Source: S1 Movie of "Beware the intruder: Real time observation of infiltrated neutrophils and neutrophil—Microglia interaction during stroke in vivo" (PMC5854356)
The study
The authors induce a small cortical infarct in anaesthetised mice by photothrombosis (Rose Bengal plus 532 nm light) and image the cortex through a cranial window by two-photon microscopy 24 h later. Irradiated mice carry bone marrow from Catchup-IVM donors, so neutrophils express tdTomato; hosts are either wild type or CX3CR1-eGFP (green microglia).

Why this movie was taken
To follow neutrophils in the affected cortex live. Magenta: neutrophils. Green: the caption says capillaries filled with FITC-dextran (70 kDa), but the green shapes in the frames look like separate branched cells, as expected for eGFP microglia in the other host; which is correct is unsure. Coloured lines are software tracks of individual neutrophils. Single panel; z-stacks of 15 images 1.5 µm apart, every 30 s for 16 min; printed clock 0 to 16 min. The printed scale bar is 30 µm (the caption says 50 µm).

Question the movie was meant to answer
Where are neutrophils in the cortex a day after photothrombosis, and what, if anything, do they do over time?

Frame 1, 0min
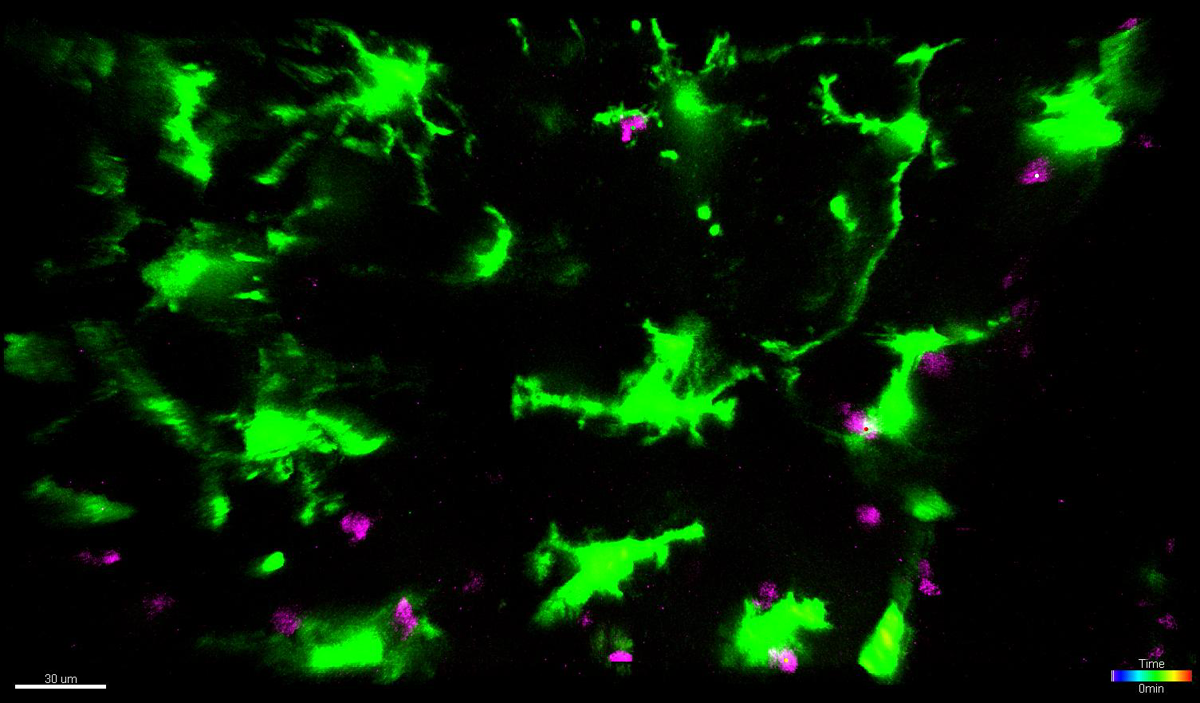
A day after photothrombosis, this cortex already contains neutrophils, scattered among larger branched cells that are probably microglia. Normally neutrophils stay in the blood, while microglia hold spaced territories and survey them with fine processes. Light-activated Rose Bengal injures endothelium and clots local vessels. In other stroke work, the inflamed vessels that result capture neutrophils, but whether these cells then enter brain tissue is debated.

The tdTomato-positive neutrophils are mostly compact bodies about 10 µm across, as expected for this cell, and several are irregular or elongated, which suggests crawling but cannot show it in one frame. The other labelled cells are separate, with broad bodies and arms, rather than continuous capillary-width tubes, which favours eGFP microglia over dextran-filled vessels. Many have thick, stubby processes, consistent with a reaction to injury, though a few keep long, slender ones.

Several neutrophils lie against these cells, one overlapping the base of a stout microglia-like cell. Contact is not proven, because the stack spans about 20 µm of depth. If the vessels are indeed unlabelled, this frame cannot separate neutrophils in tissue from those inside capillaries. The tracks will test whether they stay put, follow vessel-like paths or wander freely, and whether microglia respond.

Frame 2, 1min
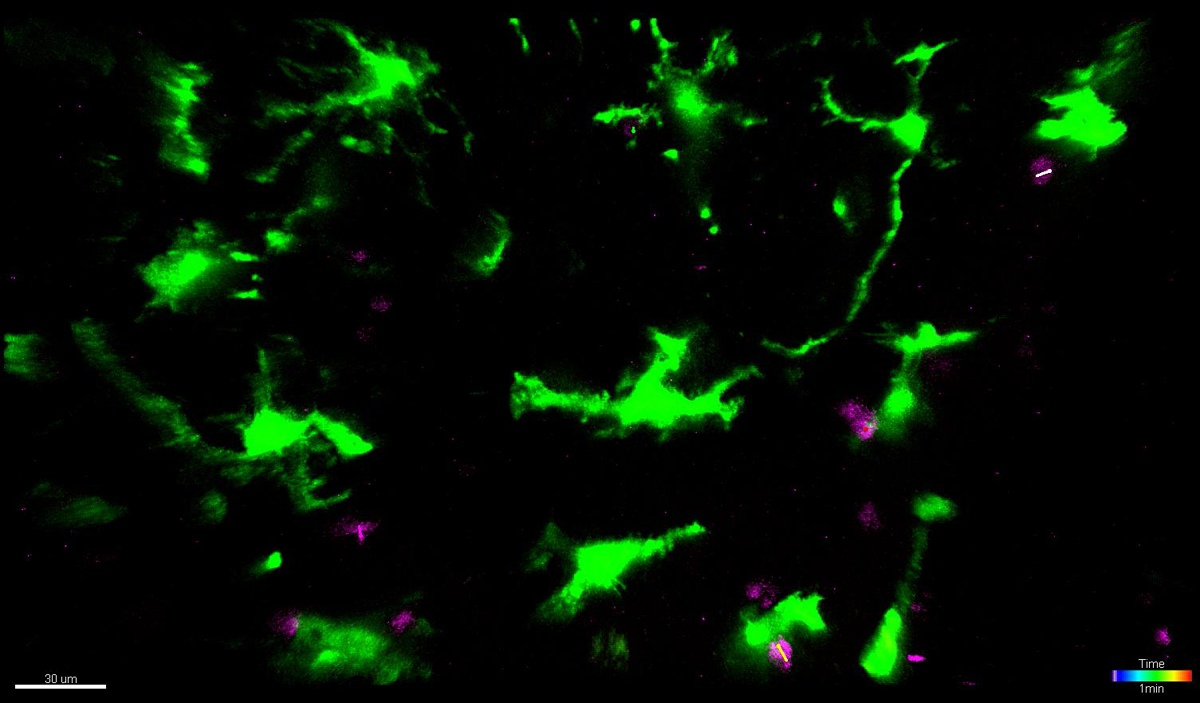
Over this first minute most of the neutrophils that can be followed hold their positions, while a few shift by up to about 5 µm. Short tracks appear on the cell below the upper-right microglia-like cell and on one at the lower edge of another. That pace would suit slow crawling or shape change in an adherent cell, not free flow in blood, but it is still close to the jitter of the tissue: the neighbouring microglia-like cell also shifts slightly.

Some faint neutrophils vanish and a few appear between the left-hand microglia-like cells. Since many branched cells lose or change parts of their outline simultaneously, a small change in imaged depth is more likely than mass arrival, departure or process retraction.

The neutrophil at the base of the stout microglia-like cell stays, yet most of its overlap with that cell is gone, so the earlier overlap may have been largely projection through depth. It gives no evidence of engulfment. Whether the neutrophils lie in vessels or tissue remains open.

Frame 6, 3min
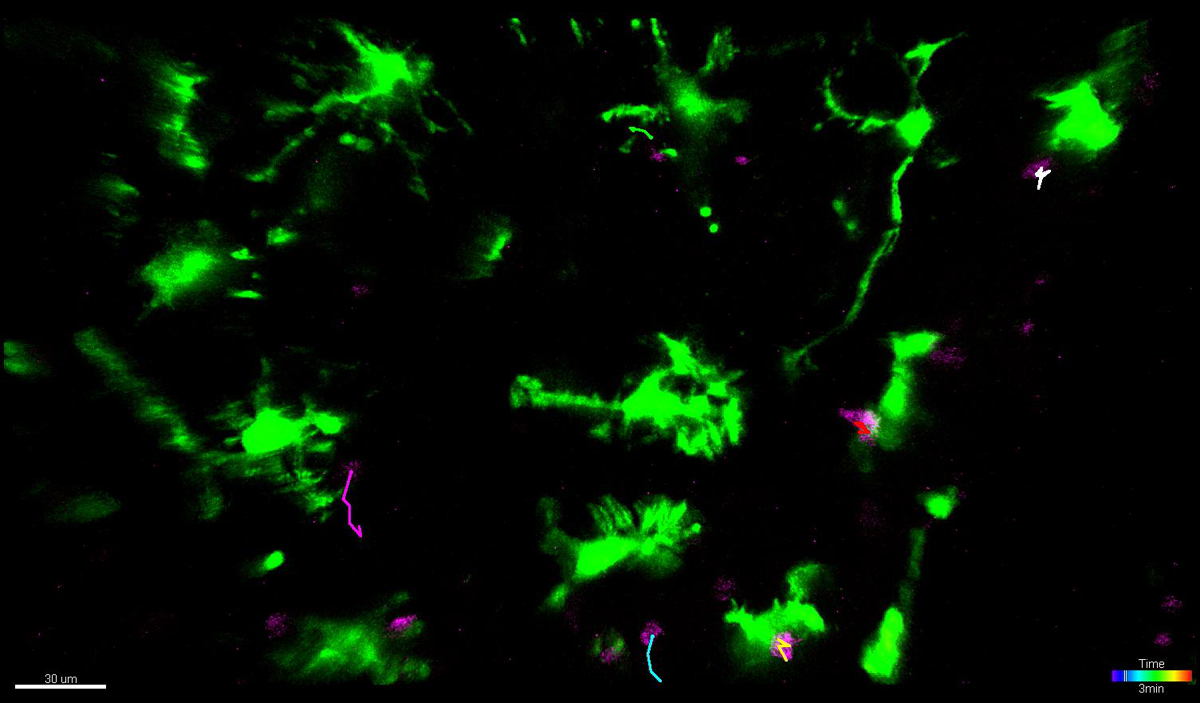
Microglia-like cells are now remodelling within tens of seconds, and some neutrophils are crawling. The central branched cell pushes out broad, fingered sheets on its lower and right sides. Its lower neighbour soon follows with a comb of upward protrusions, and a third cell raises an arm. They advance roughly 10 µm in 1-2 minutes, mostly toward the space between them, while many other cells hold their shape, so focus drift cannot explain it. This makes dextran-filled capillaries very unlikely. The convergence suggests actin-driven growth up a shared local cue, possibly ATP from damaged cells sensed by P2Y12, as in other injuries; a laser injury is also possible. No neutrophil is visible at the centre.

One neutrophil near the left branched cell travels about 20 µm and another, from the lower edge, about 16 µm, each near 10 µm/min: amoeboid crawling, far too slow for free flow. Three other tracked neutrophils only jitter beside branched cells, one overlapping its neighbour again. Vessel or tissue location stays unresolved.

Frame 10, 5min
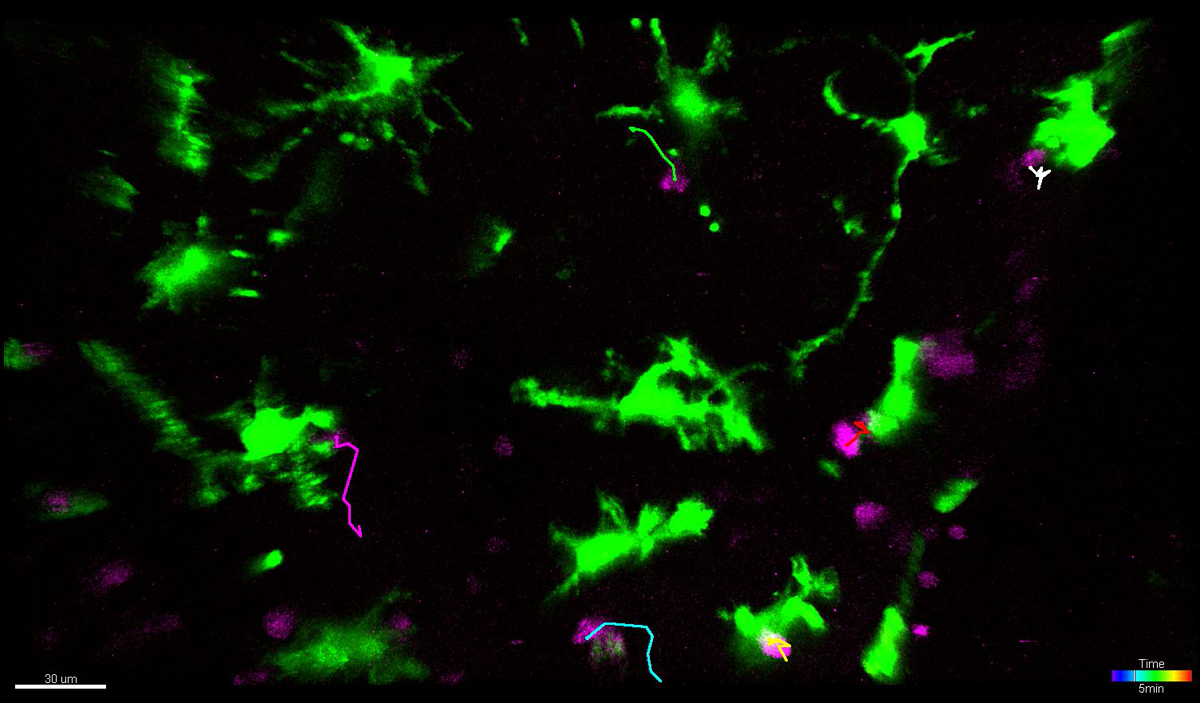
The microglia-like cells are now turning their new sheets into arms instead of closing on a target. The lower neighbour first spreads a thin veil, then gathers it into fewer, thicker processes. The third cell's arm briefly ends in a cup-like ring about 8 µm wide, with no neutrophil visible inside, then opens into a fork. The central cell's lobed front thins and sends out a fine process. Such turnover within a minute or two implies rapid actin remodelling, probably exploratory, and weakens my earlier idea of a shared wound cue.

One neutrophil crawls about 10 µm past the upper central cell. The left-hand one crawls about as far and turns into the gap beneath an arm of its branched neighbour, where the two signals begin to overlap. Another rounds up and moves several micrometres off its microglia-like neighbour, so contact, if real, was not capture; the signal overlap left behind is unexplained. The lower-edge track jumps about 15 µm in 30 s while its neutrophil is scarcely visible, so it may have switched cells. Many neutrophils appear late, but background rises too, so detection probably explains much of this.

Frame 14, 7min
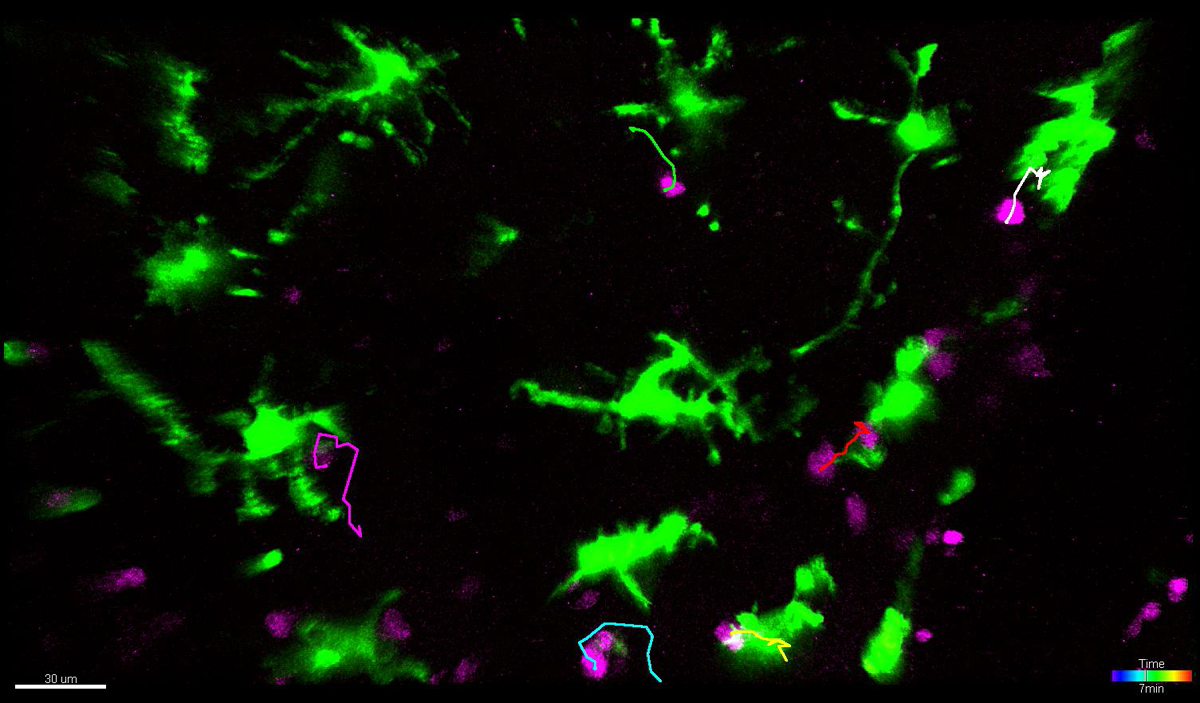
Neutrophils are now crawling off some microglia-like neighbours while one lingers against another. Below the upper-right cell, signal that seemed to be one jittering neutrophil resolves into two. One crawls away, about 12 µm in 2 minutes; the other stays at the microglial margin and fades as that cell pushes thick lobes over it. Another slides about 15 µm along the lower edge of a branched cell, still overlapping it as it emerges. Neither mover looks captured; following a shared vessel wall or tissue path would explain this equally well. On the left, a neutrophil turns within a pocket between two microglial arms while one arm curves over it. This could be contact sampling, but the pocket stays open.

A third neutrophil moves about 12 µm farther from its cell, leaving a small tdTomato-positive body behind. This probably explains the earlier unexplained overlap as a second neutrophil or a fragment. The microglia-like cell swells a veil beneath it that becomes a hook, possibly contact sampling; engulfment is not shown.

Compact neutrophils also appear between cells for single time points and then vanish, which suggests fast passage through unlabelled, perfused capillaries. The lower central cell loses its upward comb and grows a downward arm, further favouring exploration over a shared central cue.

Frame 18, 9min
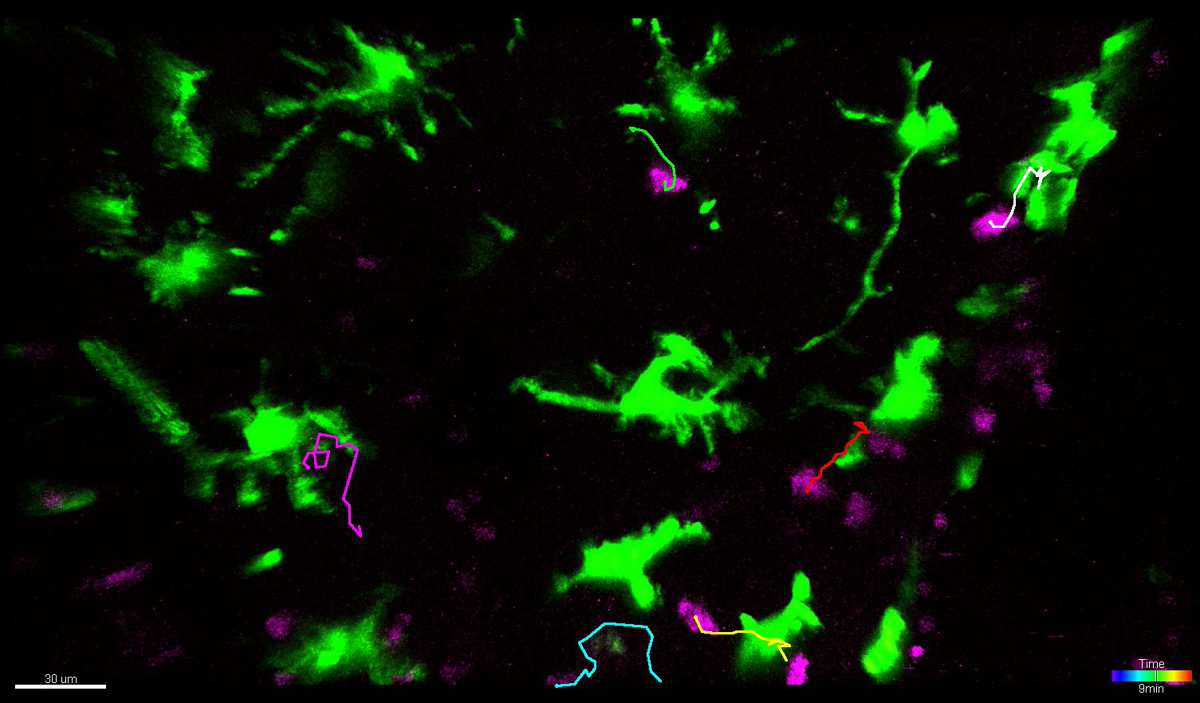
The tracked neutrophils keep crawling, and the clearest apparent captures come undone. The neutrophil at the lower-right branched cell stretches a tail back to the overlap, then pulls free within about 30 s and turns upward, covering roughly 14 µm in all. The overlapping signal goes with it, which argues against engulfment; the tail suggests adhesion at the rear, to the microglia or another surface. A second neutrophil enters near where that track began, which fits a shared vessel or tissue route, though two cells cannot prove one.

The body left beside the hook widens to neutrophil size and edges several micrometres away, so it was probably a second neutrophil rather than a fragment. The microglial hook shrinks without enclosing it. In the left-hand pocket, by contrast, the neutrophil fades almost to nothing. It may have moved out of the imaged depth; neither uptake nor escape is shown.

Elsewhere the upper-right neutrophil elongates and turns, while its former neighbour reshapes its lobes into a loop and then a fork without following. The central microglia-like cell trades its broad front for fine fingers, even with no neutrophil clearly touching them. Remodelling therefore need not depend on neutrophil contact.

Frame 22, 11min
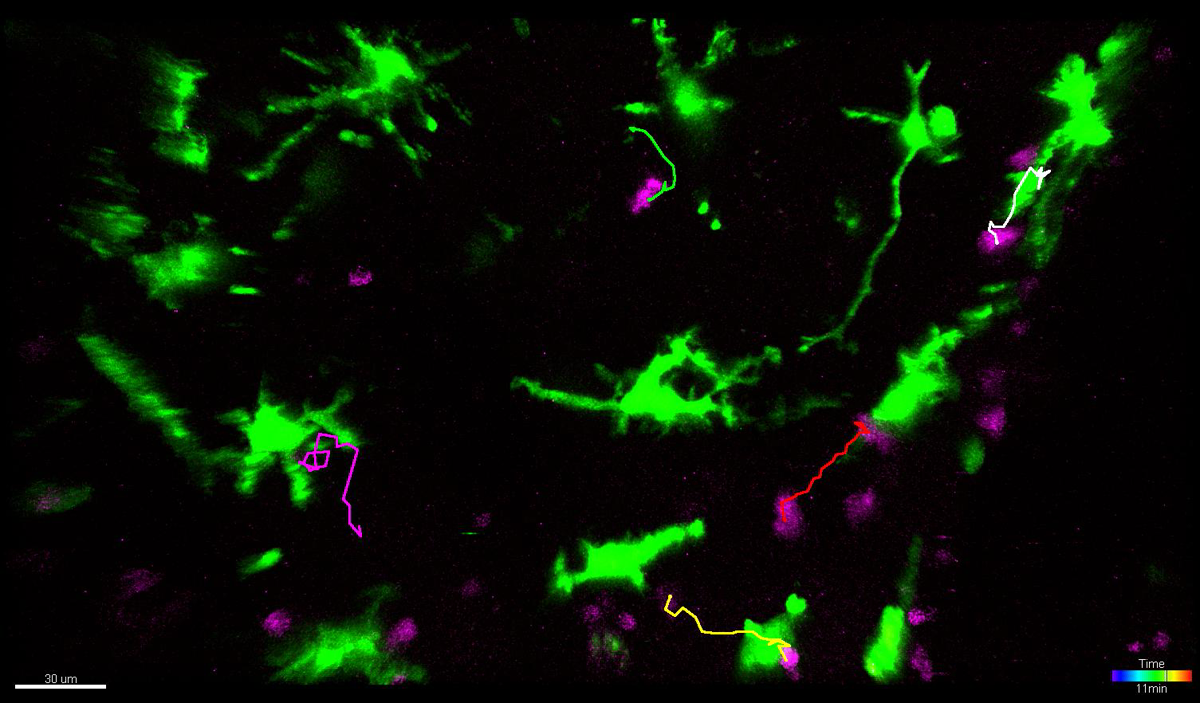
Neutrophils are now replacing one another beside the microglia-like cells. As the neutrophil that left the stout right-hand cell crawls a further 12 µm, the second one there shifts a few micrometres to overlap that cell's base, where the first began. A follower likewise edges onto the lower-right branched cell. Two such sites favour shared vessels or adhesive routes over chance encounters. Beneath the upper-right cell a neutrophil brightens where one faded earlier, so it may be the same cell back in the imaged depth rather than a newcomer. On the left, after a minute or more with almost no signal, a faint neutrophil shows again at the edge of the microglial pocket; whether it is the same cell is uncertain.

The neutrophil that left the lower-right cell rounds up and dims over about a minute while still moving, so it is probably crawling out of the imaged depth rather than being destroyed. Others appear repeatedly for single time points between the left-hand cells, and a pair flashes above the central cell, again suggesting blood flow. The left-hand appearances spread over about 25 µm, wider than one straight capillary, so a venule or several capillaries would fit better.

The microglial lobe along the departing neutrophil's path shrinks away without pursuing it. The central cell's arms almost close a ring about 10 µm wide, but no neutrophil is visible inside, so this is not evidence of neutrophil engulfment.

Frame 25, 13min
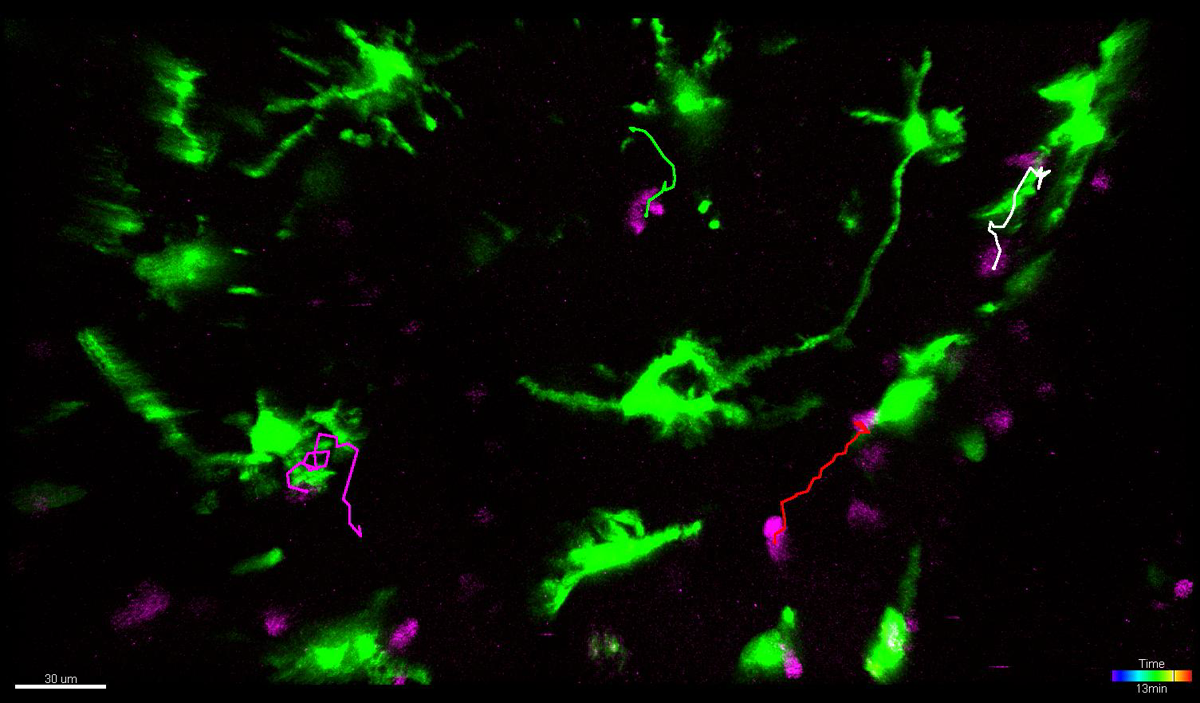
The left-hand microglia-like cell now rebuilds its processes where a neutrophil emerges beside it, renewing the question of capture. It replaces a stubby downward arm with a ruffled mesh as the neutrophil comes out at its margin; this could be contact sampling. At the lower-right cell, a neutrophil stretches along the cell's flank and then bunches up again, with roughly a third of its signal overlapping the cell. That is a candidate for uptake, but depth projection or crawling over the cell explains it equally well.

Remodelling also continues without neutrophils: the lower central cell raises a looped veil within about a minute, and the central ring persists with no neutrophil visible inside. An arm of that central cell meets the slender process of its neighbour, at least in projection.

The departing neutrophil moves about 8 µm over the interval and becomes a bright, compact body with a dimmer zone ahead of it, possibly a leading protrusion at another depth. The upper-right one crawls about 9 µm. Signal at the departure site resolves into two bodies, so probably two neutrophils were queued there. Brief neutrophil appearances still suggest blood flow.

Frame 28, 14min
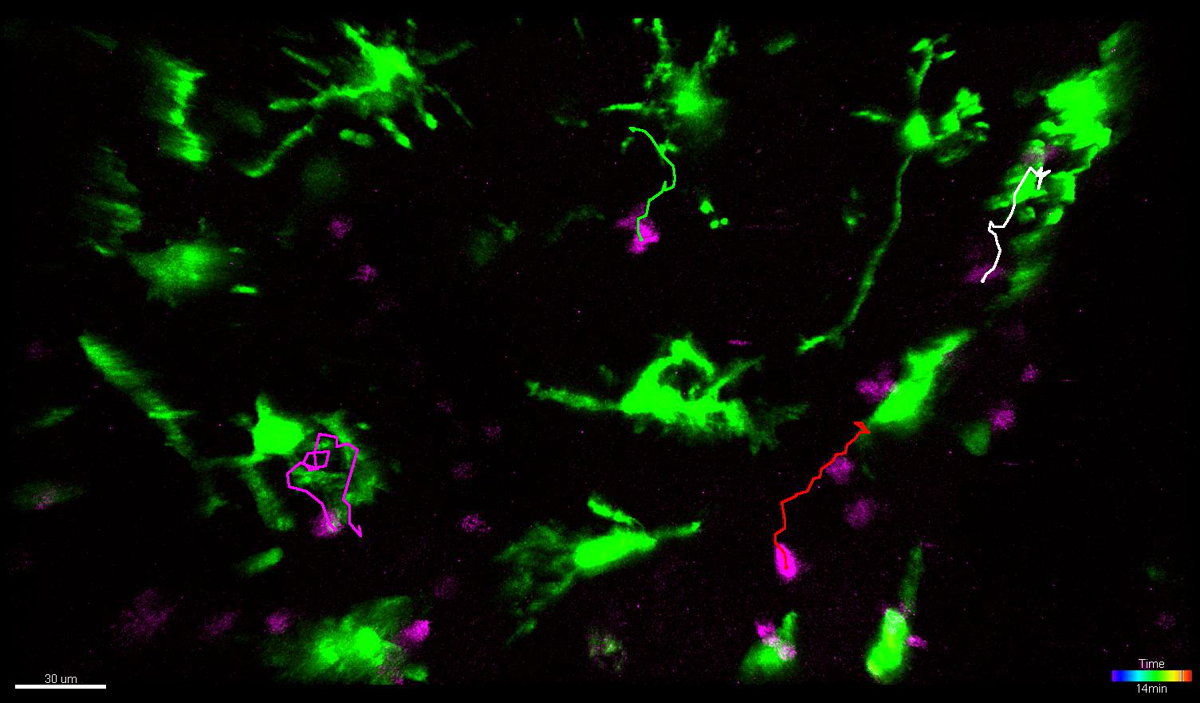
Microglial processes now advance together with a moving neutrophil, the first clear following in this movie. The left-hand neutrophil crawls about 14 µm, and the leading edge of the mesh travels about 12 µm in the same direction, staying close to it. The microglia-like cell meanwhile spreads its mesh into a thinner, wider net and enlarges the area of these processes by more than half. A response to the neutrophil is plausible, because growth began as it emerged. Arms of the same cell also extend where no neutrophil lies, however, so not all the growth is aimed at it. The neutrophil's continued travel argues against uptake so far. At the lower-right cell, tdTomato signal slides almost wholly over the cell, then stretches out past its upper margin as two linked bodies, so that candidate is unresolved.

The departing neutrophil advances into its dim front and crawls another 10 µm. A second moves about 11 µm onto its earlier path, strengthening the case for a shared vessel or tissue route. The upper-right neutrophil moves only about 6 µm and dims, while its former neighbour throws thick lobes over the departure site, where other tdTomato signal remains.

The central arm parts from its neighbour's slender process, so any contact was temporary. Its ring still holds no visible neutrophil. The lower cell opens its loop into an arm and spreads a broad, thin veil within a minute, with only fleeting neutrophil signal nearby, again suggesting exploration.

